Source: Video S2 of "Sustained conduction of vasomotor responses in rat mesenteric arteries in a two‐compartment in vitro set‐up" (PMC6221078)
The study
The authors build a pressure myograph whose bath is divided by a septum into two separately superfused compartments. One part of an isolated artery can then be exposed to a drug for minutes while the other part is not, and the diameter of both is followed.

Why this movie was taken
It shows the time course during local application of 1 µmol/L phenylephrine, an α1-adrenergic agonist. A second- or third-order mesenteric artery from a male Wistar rat is held between two glass micropipettes and pressurized (60 mm Hg in the protocol). Transmitted-light greyscale, no fluorescent marker. Left: local compartment, which receives the drug; right: remote compartment, superfused without it. The septum (position marked by a labelled line) lies in the dark central area, which hides part of the vessel. The drug label stays on screen, so it does not mark drug arrival. Scale bar 500 µm; the field is about 8.4 mm wide. Frame interval not stated; many frames are duplicates.

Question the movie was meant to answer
Does vessel diameter change in the local and remote compartments during local phenylephrine, and if so where and when?

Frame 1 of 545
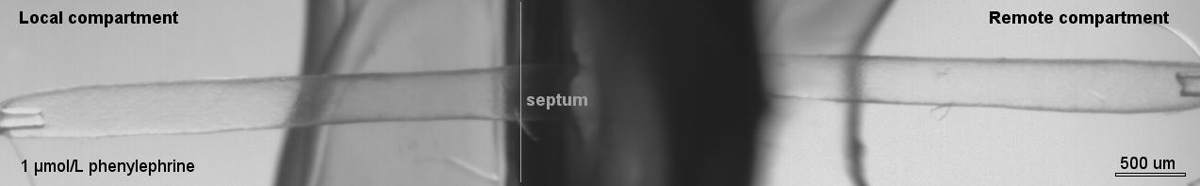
This resistance artery is relaxed along nearly all of its visible length. The wall's smooth muscle holds little or no active tone, so intraluminal pressure keeps the vessel wide. Both visible segments are roughly 320-365 µm across, with smooth, nearly parallel edges. The wall narrows where the ends are tied onto the pipettes, and tapers to about 300-320 µm where the remote segment emerges from the septum, probably because the seal stretches or pinches it there. Isolated rat mesenteric arteries typically develop little spontaneous tone at this pressure, which fits, although one frame without a passive-diameter reference cannot exclude some.

The wall consists of circumferentially wrapped smooth muscle around a single endothelial layer, neither resolved here. In such arteries, phenylephrine binds α1-adrenoceptors on the muscle. Gq and phospholipase C then produce IP3, calcium is released and also enters through voltage-gated channels, and myosin light-chain phosphorylation drives shortening, which narrows the lumen. Gap junctions link muscle and endothelial cells, so depolarization or hyperpolarization can spread along the wall beyond the stimulated cells.

The septum lets the experiment separate these effects: only the local segment will meet the agonist, so a change in the remote segment could reflect signalling along the wall, provided that no drug leaks across. Neither segment shows an evident drug constriction yet, so this frame serves as the diameter baseline, probably before the drug has taken effect.

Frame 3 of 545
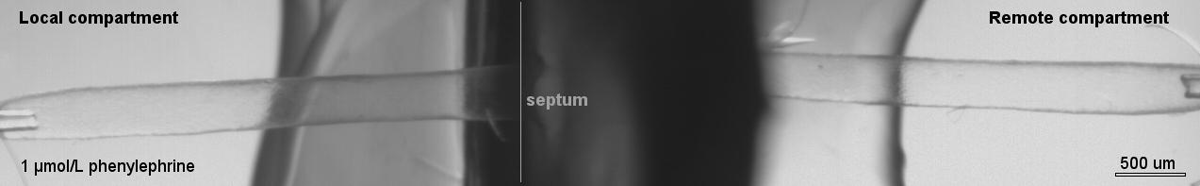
Neither segment has begun to constrict. The smooth muscle on both sides of the septum still holds the artery wide, with smooth walls and no new focal narrowing. Any α1-adrenergic activation is therefore still too weak to shorten the muscle measurably, or the agonist has not yet reached the wall.

What changed is the position of the tissue along its axis. A strand attached to the local wall beside the septum shifts toward the local pipette by roughly 200 µm, along with nearby chamber edges, while the pipette itself moves only about 40 µm. On the remote side, a small loop attached to the wall moves roughly 100 µm the other way, and a dark wall spot nearer the septum probably moves more. The wall around that spot widens slightly, from about 300 to 325 µm, while the rest of the remote segment keeps its width. Circumferential smooth-muscle contraction would narrow the vessel. Wall pushed away from the septum on both sides, with a widening beside it, is more probably passive: axial load from the settling seal is shortening the visible segments. Later diameters are best compared at matched wall landmarks, because the tissue under any fixed position has changed.

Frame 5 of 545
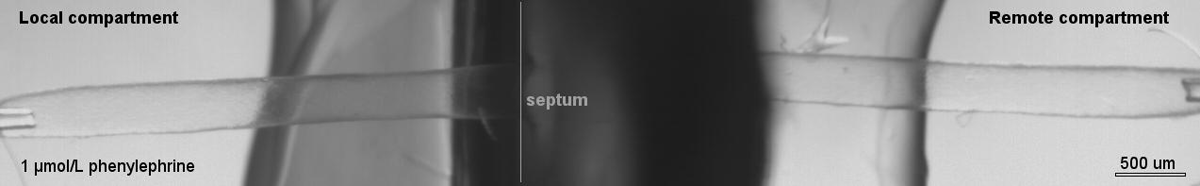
Neither segment has constricted. The smooth muscle on both sides of the septum still holds the artery at roughly 310-350 µm, with straight, near-parallel walls and no focal narrowing. Any α1-adrenergic drive in the local wall is still too weak to produce measurable shortening, or phenylephrine has not yet reached the muscle. Without a frame interval, these cannot be told apart, and the unconstricted remote segment says nothing yet about conduction along the wall.

The remote wall is still being carried along its axis. The dark spot on it moves roughly 180 µm toward the pipette, together with the outer border of the seal, while the loop nearer the pipette moves only about 70 µm; the dark septum edge itself advances little, if at all. The wall between spot and loop is therefore shortening, and it widens from about 325 to 345 µm at the spot. In the local compartment, the seal edge shifts outward by about 85 µm and the wall strand follows by about 50 µm. The spreading seal probably grips the artery and takes wall with it, so the widening is passive and opposite to what muscle contraction would do. The loop is the steadier landmark for matching diameters.

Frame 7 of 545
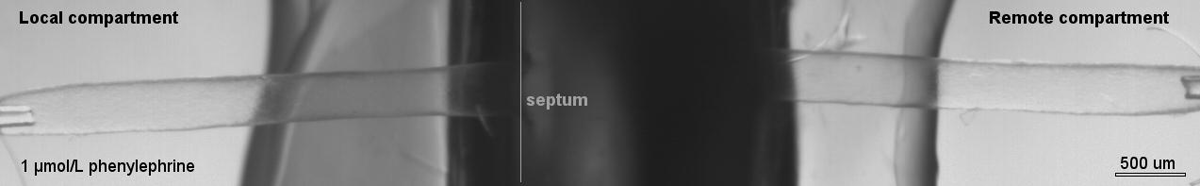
Both segments remain relaxed. Local and remote diameters stay at roughly 310-355 µm with no focal narrowing, so the smooth muscle still shows no measurable α1-adrenergic contraction and there is no local response to be conducted.

The remote wall is still being displaced along its axis. The dark septum edge now advances roughly 200 µm toward the pipette. The fibre beside it moves roughly 150 µm, the dark spot farther along the wall about 90 µm, and the small loop nearer the pipette only 10-30 µm, with most of the wall's shift in the first step. The remote segment therefore seems to be shortening, probably pushed passively by the advancing seal, and it widens by a few per cent at the spot, whereas circumferential muscle contraction should narrow the lumen. The local strand barely moves.

Because the edge outruns the wall, the seal now slides over the remote artery as well as dragging it, covering some of the wall. The loop remains a steadier diameter landmark than the fibre by the septum.

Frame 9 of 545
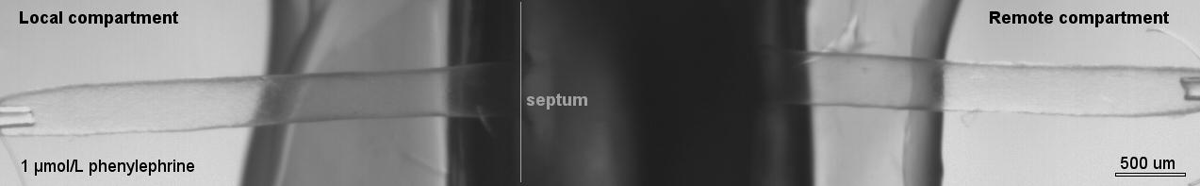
Neither segment has begun to constrict. The smooth muscle still holds both the local and remote walls near 340-350 µm, with no focal narrowing, so any α1-adrenergic activation remains below what is needed to shorten it measurably. With no local constriction, conduction along the wall cannot yet be judged.

The remote wall is still being displaced along its axis, but less. The seal edge advances roughly 100 µm toward the pipette, more in the first step than the second, while a dark spot on the wall follows by only about 30-40 µm. The loop nearer the pipette and the strand on the local wall stay essentially in place. The artery is therefore probably being dragged and slightly compressed next to the septum while the seal also slides over it, covering more of the remote segment. This graded displacement at constant diameter still favours passive loading over muscle contraction, and the loop remains the steadier landmark.

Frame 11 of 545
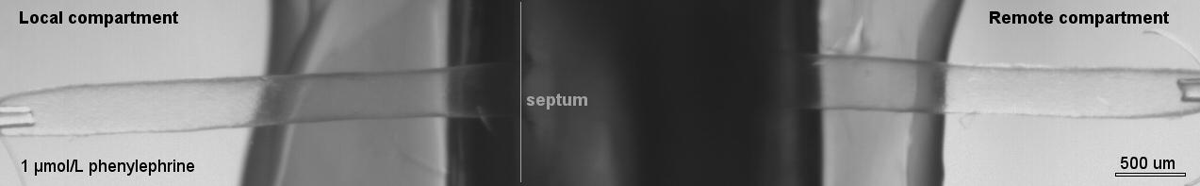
Neither segment has begun to constrict. The smooth muscle keeps both walls near 340 µm, with no focal narrowing, so any α1-adrenergic activation still produces no measurable shortening. Conduction remains untestable until the local wall responds.

The remote artery is still being loaded passively along its axis, and the movement is dying away. The seal edge advances roughly 75 µm, about two thirds of it in the first step, while the dark spot on the wall follows by only about 20 µm and the loop nearer the pipette hardly moves. The seal is therefore mostly sliding over the wall, with some drag. The remote pipette tip also seems to shift a few tens of micrometres toward the septum, which would slightly reduce axial stretch. This may be adjustment or drift of the mount, and does not imply muscle contraction, since the diameter is unchanged. The local strand stays in place, so the local segment is a mechanically steadier baseline.

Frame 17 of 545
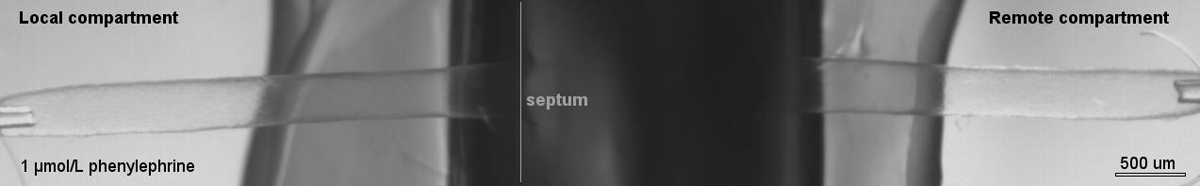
Neither segment has begun to constrict. The smooth muscle still holds the local walls at about 310-350 µm and the remote walls at about 330-370 µm, widest beside the seal, with straight edges and no focal narrowing. The lower edge of the remote wall shifts sideways by 10-20 µm, back and forth, but a dark spot within the same wall shifts with it. The whole vessel is therefore being nudged, and the muscle is not shortening.

The axial loading has now largely stopped. The seal edge advances only another 15-30 µm, compared with roughly 75 µm in the previous interval. The dark spot, the loop and the remote pipette all drift about 30 µm toward the septum together, so the segment between them is moved as one piece without being shortened further. This decay supports passive settling, and the artery stayed wide throughout, so the displacement evidently did not trigger a stretch-induced contraction large enough to see.

With both segments mechanically quieter, this is the cleanest pre-response baseline so far. Later narrowing would be easier to attribute to smooth muscle tone. Either α1-adrenergic drive is still below threshold or phenylephrine has not yet reached the local wall.

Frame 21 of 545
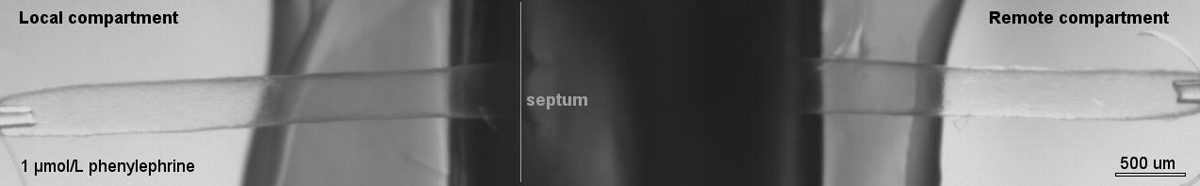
Neither segment has constricted. The smooth muscle on both sides of the septum still holds the wall at about 340 µm, with straight edges and no focal narrowing, so α1-adrenergic activation has produced no measurable shortening in the local segment. The remote wall and the seal edge beside it shift by no more than about 10 µm, without a lasting trend, which is no larger than the jitter seen in the previous interval.

The quiet baseline therefore persists, and the earlier axial loading has not resumed. The artery also shows no rhythmic narrowing and widening, so there is no sign of vasomotion over these few frames. Whether phenylephrine has yet to reach the local muscle or is present below its effective concentration remains open, and the steady remote diameter cannot yet test conduction along the wall.

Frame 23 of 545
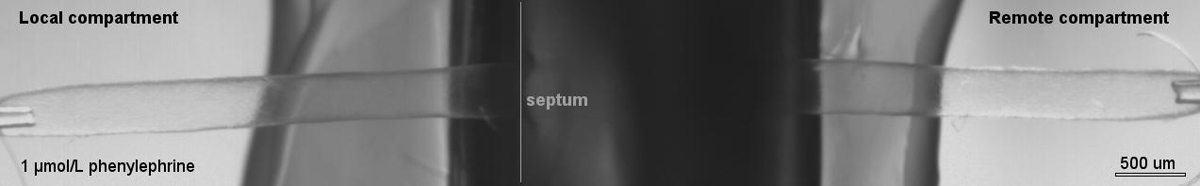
Neither segment has constricted. The smooth muscle still holds the local and remote walls at about their baseline width, with straight edges and no focal narrowing, so the local wall shows no measurable α1-adrenergic contraction.

In the remote compartment, the vessel's upper and lower edges move together by a few micrometres and back. The seal edge, a spot on the wall and the small loop beside it shift roughly 10-15 µm toward the septum in the last step. Because these structures move together without the edges converging, this is probably residual jitter of the mount, not muscle shortening, and it is no larger than the earlier wobble.

The baseline therefore stays stable in both compartments, and there is still no local response with which to test conduction along the wall.

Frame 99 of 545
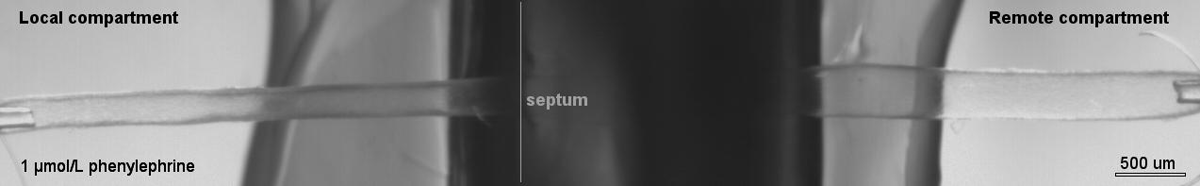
The local smooth muscle is now contracting strongly, so phenylephrine has evidently reached it. The wall starts to narrow near frame 45, first about midway along the local segment, and within about ten frames along its whole visible length. A start in the middle probably shows where the drug arrives first. The contraction is gradual: about half complete near frame 75, about three quarters by now, when the outer diameter is 230-250 µm instead of 350-380 µm, and still deepening. The wall appears thicker as the lumen shrinks, as expected when a nearly constant volume of wall is pulled around a smaller circumference. This fits α1-adrenergic calcium mobilization and myosin activation, neither visible here.

The remote muscle is also beginning to shorten, weakly and later. Beside the septum the wall starts to narrow between about frames 75 and 85 and has lost about 7% of its width. In the open bath toward the pipette it starts near frame 90 and has also lost about 7%, from roughly 355 to 330 µm, after having widened slightly. The 30-45 frame lag behind local onset could mean depolarization that takes time to reach contraction threshold through gap junctions, or a small amount of phenylephrine crossing the seal. Roughly 2 mm of artery is hidden between the two segments, so neither can be excluded.

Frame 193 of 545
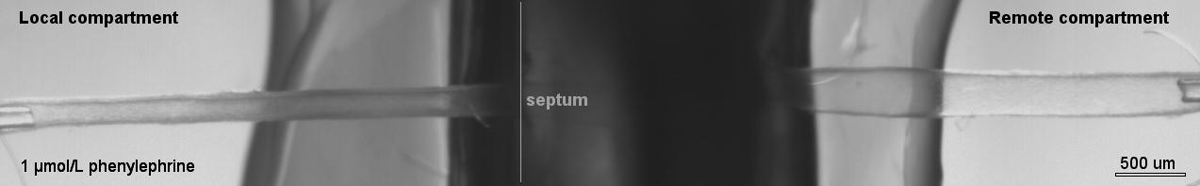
The local smooth muscle goes on contracting and reaches its plateau. The outer diameter falls further, from 230-250 to about 175-215 µm, and changes little after about frame 170, with no relaxation or sign of desensitization.

The larger event is in the remote compartment, where the muscle shows two different responses. Near the septum the wall narrows slowly and steadily, from about 360 to 315 µm at the dark wall spot and to about 300 µm beside the seal. Farther away, in the open bath toward the pipette, the wall constricts more strongly but transiently. It narrows by about a quarter, from roughly 355 to 260-275 µm near frame 140, reopens to about 300-320 µm within about ten frames after frame 150, then tightens again to about 280-300 µm. This outer stretch of about 1.5 mm acts nearly in unison, while the wall between the two zones narrows least.

A response that fades with distance, as expected from decaying depolarization, therefore fits only the zone near the septum. The unison farther out suggests either muscle cells well coupled by gap junctions or a stimulus arriving through the remote bath, such as a little leaked phenylephrine. The local segment shows no matching swing, so a change in intraluminal pressure is an unlikely cause. The seal edge draws back after about frame 170, well after remote narrowing began.

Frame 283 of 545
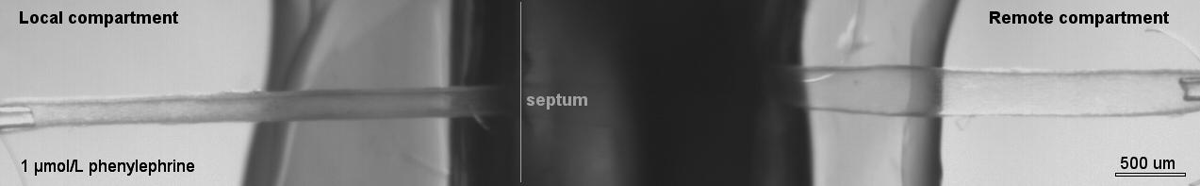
The artery moves toward a plateau. The local smooth muscle holds its α1-adrenergic constriction at about 175-215 µm, without relaxation or rhythmic vasomotion, so contractile activation is still balancing the pressure that would reopen the vessel.

The remote muscle toward the pipette first contracts a second time. That stretch tightens in unison to about 255-265 µm near frame 207, almost 30% below its relaxed width, reopens to about 300 µm by frame 240 and then holds there. Two such swings, with no counterpart in the local segment, look like irregular vasomotion or a fluctuating stimulus in the remote bath. In rat mesenteric arteries, micromolar phenylephrine commonly evokes vasomotion driven by L-type calcium channels [PMC7418934], although two irregular events do not establish a rhythm.

Near the septum the remote tone changes slowly. The wall is about 290 µm wide beside the seal and about 310 µm at the dark spot. It is widest, about 340 µm, a few hundred micrometres beyond the spot, and narrower again, about 300-310 µm, toward the pipette. Tone is therefore present in two zones with a weaker one between, which a single decaying signal from the local segment does not easily explain.

The seal edge has crept roughly 50 µm toward the septum, probably by passive axial recoil.

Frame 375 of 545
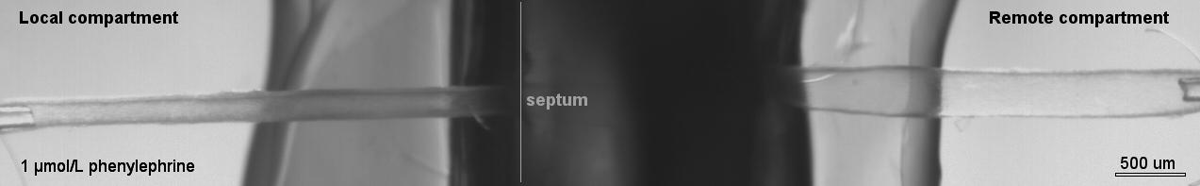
The plateau persists in both compartments. The local smooth muscle still holds the artery at about 180-220 µm, with at most a few micrometres of give and no vasomotion, so the α1-adrenergic drive shows almost no sign of fading. In rat mesenteric arteries, sustained phenylephrine contraction depends largely on calcium entry through L-type channels [PMC6372516], not measured here.

The remote muscle keeps its partial tone in both zones. The wall is still about 290 µm wide beside the seal and about 310 µm at the dark spot. It is widest, about 340 µm, just beyond, and about 305-315 µm toward the pipette, where it has relaxed by only a few per cent. The strong transient contractions of that outer stretch have not recurred. The constriction is not spreading or deepening, which argues against accumulating drug but cannot separate maintained conducted depolarization from a small, steady leak.

The axial creep has stopped: the seal edge and dark spot shift by no more than the mount's wobble. The fibre flutters while the wall width stays stable, probably because bath flow or vibration moves it; it does not reflect pulsatile muscle contraction.

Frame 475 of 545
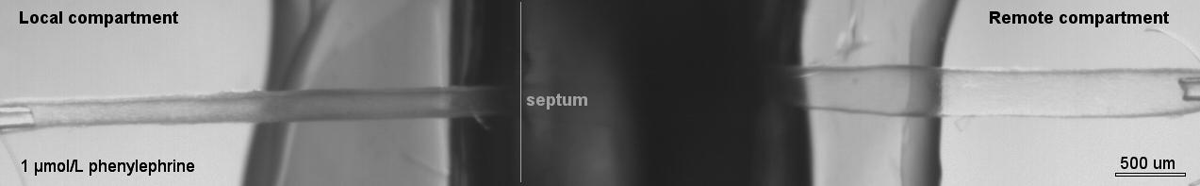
The artery remains close to the same steady state. The local smooth muscle still holds it at about 180-220 µm, without vasomotion, so its α1-adrenergic contraction continues to balance the distending pressure with little visible desensitization.

The remote muscle keeps its tone in two zones that drift in opposite directions. Beside the seal the wall stays at about 285 µm and at the dark spot at about 305 µm. Toward the pipette it relaxes slowly, from about 303-316 to 307-323 µm, so that zone is gradually giving up its constriction. The wall-attached fibre swings and the vessel jitters repeatedly, but its two edges keep their spacing, so this is not rhythmic contraction.

A third explanation for the taper beside the seal is possible: phenylephrine may have diffused into the hidden stretch and constricted muscle there, leaving the visible taper as the border of that constriction. A stable border would then mean that diffusion and washout have balanced. Neither this nor conducted depolarization can be excluded without seeing the hidden wall or testing a tracer.

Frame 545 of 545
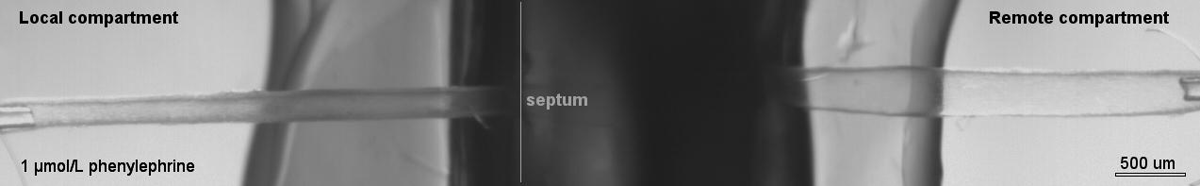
The artery ends the movie with the local constriction intact. The local smooth muscle still holds it at about 180-220 µm, with almost no relaxation and no vasomotion, so α1-adrenergic drive is sustained for as long as we can see.

The remote muscle is not quite steady. In the outer stretch toward the pipette the wall begins to tighten again in unison after about frame 520, from about 320 to 290-305 µm, and the wall near the dark spot loses a few micrometres more. The movie stops before this reaches a minimum, so it may be the start of a third transient contraction. The fibre beside the seal swings and the wall jitters without any matching change in width.

Across the movie, local constriction is strong and maintained along the whole visible segment. The remote response starts 30-45 frames later and is weaker: slow and graded near the septum, transient and synchronous farther out. The graded zone could come from decaying electrical spread through gap junctions or from phenylephrine diffusing past the seal. The outer contractions, which are stronger than the narrowing of the wall between the zones, probably need drug in the remote bath or regenerative activity of coupled muscle. The movie shows neither a tracer nor a clear washout to settle this or test reversibility.

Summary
In this artery, circumferential smooth muscle sets the diameter against intraluminal pressure. Phenylephrine is known to activate α1-adrenoceptors, raising calcium and driving myosin-based shortening. The movie shows the resulting diameter change but not the signalling. Frames are the only clock. In frames 1-23, neither segment constricts; the remote wall is pushed axially as the seal settles, and passively widens beside it. Near frame 45 the local muscle starts to contract, first about midway along the segment. It is half contracted near frame 75 and, after about frame 170, holds at 175-215 µm outer diameter instead of 350-380 µm, with a thicker-looking wall. The remote muscle follows weakly from about frames 75-90. Near the septum it narrows slowly and stays narrowed. Toward the pipette it contracts by a quarter or more near frames 140 and 207, reopening partly each time, then relaxes slowly and begins to tighten again after frame 520.

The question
Diameter changes in both compartments. The local segment constricts by roughly 40-50%, gradually and without substantial recovery. The remote segment starts 30-45 frames later. Beside the seal it settles at about 285-290 µm and at a fixed wall spot at about 305-310 µm, from about 360-370 µm. Toward the pipette it swings from about 355 to 255-275 µm twice, then stays near 300-320 µm, while the wall between these zones narrows least. Strong sustained contraction therefore does not spread to the visible remote artery, but a weaker, partly transient response appears there. In a companion film of what looks like the same artery, phenylephrine in both compartments narrows the remote wall to about 150 µm, so remote muscle can respond fully. Absolute times are unavailable, roughly 2 mm of artery is hidden, and no tracer or clear washout is shown, so conducted depolarization cannot be separated from drug leakage.

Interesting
1. The outer remote wall contracts and reopens nearly in unison over about 1.5 mm, with no matching swing locally. The event is clear, its cause is not: irregular vasomotion of coupled muscle, or drug reaching the remote bath in pulses. α1-blockade in the remote bath only, gap-junction or L-type channel block, or a dye tracer would separate these.

2. The remote seal edge draws back after about frame 170, long after remote narrowing began, so a disturbed seal did not start the remote response. Earlier leakage remains possible. A dye in the local bath would test it.

3. Local constriction begins about midway along the segment and spreads to both ends within about ten frames. Drug arriving there first is the probable reason; more sensitive muscle is another. Confidence in the pattern is moderate. Reversing the superfusion flow would tell.

4. The local muscle holds its constriction almost without fading or vasomotion. In rat mesenteric arteries, phenylephrine contraction relies largely on L-type calcium entry [PMC6372516]; that this sustains the plateau here is a guess. Calcium imaging, channel block and washout would test it.

